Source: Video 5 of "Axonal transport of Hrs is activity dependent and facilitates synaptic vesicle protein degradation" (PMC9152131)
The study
The authors film fluorescently tagged endosomal proteins in axons of cultured rat hippocampal neurons and test whether neuronal firing affects their transport.

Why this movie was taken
Rab5 is an early endosome marker, filmed for comparison with Hrs. Neurons (13-15 days in vitro) in microfluidic chambers that separate axons from cell bodies express EGFP-Rab5 from lentivirus. They were treated for 2 h with bicuculline and 4-aminopyridine (Bic/4AP), drugs that raise action potential firing. Single panel, one channel shown in grey; bright spots are EGFP-Rab5 puncta. According to the matching caption, the soma is to the right. Epifluorescence, one frame every 5 s, 50 frames, printed clock 0 to 245 sec. No scale bar is visible.

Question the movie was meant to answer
How do Rab5 puncta behave in axons after 2 h of Bic/4AP, in terms of motility, direction and speed?

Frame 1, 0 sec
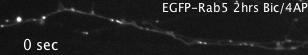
These axons belong to rat hippocampal neurons that have had two hours of heightened firing: bicuculline blocks GABA-A inhibition, and 4-aminopyridine blocks potassium channels that normally help end each action potential. EGFP-Rab5 reports early endosomes, the compartments that receive membrane and proteins taken up by endocytosis, including some synaptic vesicle components. GTP-bound Rab5 sits on their membranes and recruits effectors, among them the kinase that makes PI3P, the lipid that Hrs binds. Axonal microtubules point their plus ends away from the soma, so kinesins carry cargo distally and dynein carries it back; many endosomes also pause or stay anchored, often near presynaptic sites. The movie asks whether Rab5 endosomes move after this stimulation, which way and how fast, as a comparison for Hrs.

At the start, Rab5 lies in discrete puncta, some in short rows of two or three, over a fainter glow along the axons that is probably soluble and unresolved vesicular Rab5. At least two thin processes run together and separate in places, with short side projections. One distal body is much larger and brighter, perhaps a cluster of endosomes or a swelling filled with Rab5. A single frame cannot tell moving endosomes from anchored ones.

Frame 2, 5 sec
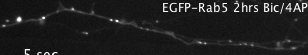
Most Rab5 endosomes hold their positions over these 5 seconds. The rows along the soma-side stretch, the large distal body and the punctum on the separate faint process all stay where they were. In other hippocampal axons Rab5 endosomes average roughly 0.5 µm/s distally and 0.8 µm/s toward the soma (PMC6385319), so a steadily running one would probably have covered several micrometres by now, and no bright punctum has clearly jumped that far. The static ones may be paused, tethered to actin or other presynaptic scaffold, or caught between opposing kinesin and dynein; one interval cannot separate these.

One dim punctum probably did run: it lay between the large body and its bright neighbour, and now that place is empty while a faint spot sits against the neighbour's distal side, as a dynein-driven step toward the soma would leave it. Other motion is only hinted at. In the bright mid-axon pair, the elongated member looks rounder and sits slightly more distally, while the most distal punctum has edged toward the soma; either could be a short motor-driven step or local jiggling.

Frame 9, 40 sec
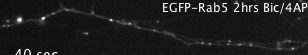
Rab5 endosomes are moving, but in short, interrupted runs in both directions. The brighter mid-axon punctum was probably two overlapping endosomes, so its slight distal shift in my last note was not a real step. By 10 sec one part emerges on the soma side, runs toward the soma until about 20 sec, where it briefly appears double, then stalls where the processes diverge, as dynein-driven cargo might on meeting an obstacle or losing its motor. The part left behind dims near 35 sec as a small punctum appears between it and its distal neighbour, which then brightens. That fits a distal transfer or merger, though overlap cannot be excluded. Farther toward the soma on the same axon, a long-paused punctum runs somaward between 30 and 40 sec.

Near the distal branch point, another punctum moves distally from about 10 sec and at 25 sec becomes two: one stays by the branch and backs up slightly, the other continues past it and stalls by 30 sec. It was therefore probably two endosomes, though fission is possible. The most distal one does continue toward the soma before stalling, and a second appears behind it. In the soma-side rows two puncta close up into one elongated spot while the others shift little. The large body and the isolated punctum stay put, probably tethered.

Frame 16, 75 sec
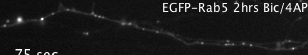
Rab5 endosomes that had been sitting still now start to move, in both directions, so a pause does not mean permanent anchoring. The bright mid-axon punctum holds until about 50 sec, then sets off distally and speeds up, presumably as kinesin gains the upper hand. It stretches by 70 sec and by 75 sec has become three dimmer puncta in single file. It was therefore probably several endosomes travelling together and separating, though fission of one endosome is possible; this weakens the merger I suggested earlier. Its small soma-side neighbour shifts distally with it by 60 sec, then reverses toward the soma, as cargo carrying both kinesin and dynein can.

The soma-side row is no longer nearly static: one punctum runs toward the soma from about 60 sec, slowing to nothing only once it nears its neighbours, if it stops at all, while an elongated spot resolves into two that part in opposite directions. The large distal body and isolated punctum remain fixed.

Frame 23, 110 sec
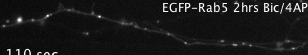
Rab5 endosomes keep changing state rather than travelling continuously, and speeds differ strongly. Near the row toward the soma, one punctum runs distally at a fairly steady pace until about 90 sec, presumably on kinesin, then stalls at the bend where the processes converge. By contrast, the bright punctum beside the large distal body creeps toward the soma about six times more slowly, moving clear of the faint bulge on the axon that it had partly covered; drag from a tether or opposing motors could explain this pace. A dimmer punctum emerges between it and the large body and also heads somaward, advancing most after 100 sec.

A mid-axon punctum holds until about 95 sec, then runs toward the soma, another pause ended by probable dynein transport. The three puncta in file regather slowly: one lingers at the base of the nearby side projection until about 90 sec, three are distinct again at 95 sec, and by 105 sec a single bright spot remains. Returning together favours associated endosomes over fission. In the soma-side row, puncta similarly close up into one elongated spot; fusion and overlap cannot be distinguished. On the parallel process, one punctum steps distally by 90 sec and slips briefly back at 100 sec. The large body and isolated punctum stay fixed.

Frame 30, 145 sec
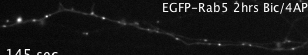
Several paused Rab5 endosomes now run distally, probably driven by kinesin, in separate bursts rather than one coordinated wave. The elongated spot from the soma-side row tightens into one bright punctum and runs until about 125 sec, then nearly stalls. A dimmer punctum emerges ahead of it by 120 sec and gains ground, but briefly slips back at 140 sec, as opposing motors could cause. This favours overlapping or loosely attached endosomes over complete fusion, though fission remains possible. On the parallel process, another punctum barely creeps until about 125 sec, then accelerates distally. The endosome stalled at the bend waits until 140 sec before jumping distally, shortly after its distal neighbour sets off; that stop was a pause, not a final anchoring.

Traffic toward the soma continues, presumably on dynein. The punctum that had sat near the distal branch point leaves after 110 sec and by 145 sec has run to the base of the next side projection, where it meets or overlaps the endosome already there and the spot brightens. The bright mid-axon spot comes apart into two from 115 sec and regathers slightly somaward at 145 sec. The punctum beside the large body has stopped creeping and only jiggles. The remaining soma-side pair, large body and isolated punctum stay put.

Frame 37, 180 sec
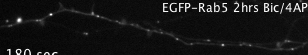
Rab5 endosomes at the distal end now advance toward the soma, but in short steps that end in new stalls. The dimmer punctum between the large body and its bright neighbour runs fastest at first and slows at the axon's faint bulge by 160 sec. By 170 sec it has become two dimmer puncta, one slightly distal, which then hold. Separation of associated endosomes fits better than fission, though both remain possible; the bulge may be a capture site. The bright neighbour hardly moves until 160 sec, then steps toward the soma, meets or overlaps the faint punctum ahead, and slips back slightly. On the far side of the large body, another punctum approaches along the axon and stops short of it, appearing double at 180 sec.

The axon itself changes: from about 160 sec a short side protrusion becomes visible mid-axon and is clear by 170–180 sec, beside a punctum that was already sitting there. This may be a filopodium or small membrane outgrowth, or a process moving into focus; the Rab5 glow does not say what drives it.

Kinesin-like movement continues too. The bright mid-axon spot, paused until 160 sec, sends a part distally by 165 sec. The dim leader from the soma-side row runs distally and slows as it nears the bend, while its bright follower backs up slightly. The large body, isolated punctum and soma-side pair barely move.

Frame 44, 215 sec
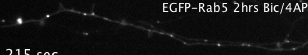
Rab5 endosomes now converge on the large distal body from both sides. The two puncta stalled at the faint bulge regather by 185 sec, reverse and run distally, reaching the body by 205 sec; any capture at the bulge was therefore brief. Two dim puncta moving toward the soma along the axon meet the body's lower edge by 200 sec. The combined signal rises about 30% and stays up to 215 sec, but only on the side facing the axon, as a soma-side lobe; the rest of the body does not brighten. Endosomes have therefore stopped beside it for at least 10 sec, with no sign yet that they pass Rab5 into it. The body could be a docking or sorting site, or simply lie beside the track.

Elsewhere distal movement prevails, probably through kinesin. One punctum passes the more soma-ward side projection quickly, then slows, leaving at its base the endosome that was already there. The bright neighbour of the body creeps distally, reversing its earlier drift. Two more puncta, paused until 200–205 sec, step distally, including the bright follower from the soma-side row. The endosome at the bend only creeps round it. A dim punctum runs the other way, joining by 200 sec the stationary one beside the new protrusion, which persists. The isolated punctum stays fixed.

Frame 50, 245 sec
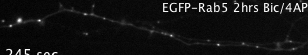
Rab5 endosomes end the movie as they behaved throughout, in short runs both ways broken by pauses and reversals. One bright punctum emerges on the distal side of the large body by 220–225 sec as the body loses its lower lobe, then stalls. The body's signal falls back by 225 sec to about its level before the visitors arrived, so most of what came near left again. Passage or a brief stop alongside fits better than fusion with the body, which itself stays put.

The body's bright neighbour creeps distally, nearly pauses from about 225 to 235 sec, then advances past the faint bulge on the axon, probably as kinesin regains traction. Near the side projection, one punctum runs distally until 225 sec and is back by 235 sec, where it joins a dimmer one. Another appears near the tip of the projection at 225 sec and stays there; the base dims in the same interval, so an endosome probably moved from the base into the projection. The endosome creeping from the bend runs distally from about 225 sec and meets or overlaps the next punctum by 235 sec.

The newer mid-axon protrusion fades by about a third after 235 sec. Even the long-fixed soma-side pair separates: one member jumps toward the soma by 230 sec, then stops.

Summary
Rab5 marks early endosomes, which sort endocytosed membrane and proteins; in axons, kinesins generally carry such cargo distally and dynein carries it toward the soma. In these stimulated axons, Rab5 endosomes spend much of their time paused and move in short runs both ways. Few shift in the first 5 s. By 40 sec, one part of the bright mid-axon pair has run toward the soma and stalled; from about 50 sec, another runs distally. Pauses often end: the soma-side row breaks up between 60 and 145 sec, an endosome held near the distal branch point runs somaward at 110–145 sec, and one stalled at the bend from about 90 sec leaves at 140 sec. Near the distal end, two puncta reach a faint bulge on the axon, regather and reverse by 185 sec. Endosomes meet the large distal body at 200–205 sec; one emerges beyond it by 220–225 sec and the body's signal returns to its earlier level. That body and the isolated punctum on the faint process stay fixed throughout, probably tethered. A side protrusion also appears mid-axon at 160–180 sec. Staggered starts suggest local control of each endosome's motors or tethers rather than one axon-wide signal.

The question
The movie answers this partly. After 2 h of Bic/4AP, Rab5 endosomes are motile but intermittent and bidirectional. Somaward runs (10–20, 60–75, 110–145 and 145–160 sec) and distal runs (50–75, 75–90, 110–125 and 185–205 sec) both occur. Along the main axon, about 17% of 5 s steps show clear displacement, split almost equally between the two directions before and after 110 sec, so there is no clear net bias. Comparing 0, 40, 110, 180 and 245 sec shows both rearrangement and fixed puncta. Speed varies about sixfold between slow creep and fast runs, but without a scale bar it cannot be given in µm/s. Imaging several times per second in other hippocampal axons found a somaward bias among the fastest Rab5 endosomes, which sampling every 5 s would tend to miss (PMC6385319). In the study's axon labelled EGFP-Rab5 control, puncta also pause and run both ways, with clear steps about half as frequent (8%). With one axon each, and overlapping processes here, this does not show that firing changes Rab5 transport.

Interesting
First, endosomes meet the large distal body from both sides, raise the combined signal by about 30% at 205–215 sec, and the rise is gone by 225 sec. I am fairly confident they stop beside it and mostly leave; whether it is a presynaptic or sorting hub, or merely lies beside the track, is a guess. Photoactivating Rab5 in the body, with bassoon and PI3P labels, would show release and identity.

Second, endosomes pause or slow at shape changes in the axon: at the bend (stopped about 90–140, creeping about 185–225 sec) and at the bases of side projections, where one probably moves inside at 225 sec. The new mid-axon protrusion appears beside an endosome already waiting there. Microtubule ends, actin or synaptic capture could cause the stops, and local membrane supply could link endosome and outgrowth, but one case may be coincidence or a change of focus. EB3 and actin imaging, then local actin disruption, would test it.

Third, bright puncta separate and regather (75–105, 115–145 and 170–185 sec), suggesting loosely attached endosomes that move together. I am moderately confident, since overlap and fission remain possible. Faster super-resolution imaging or correlative electron microscopy could separate these, and two-colour photoconversion would detect mixing.

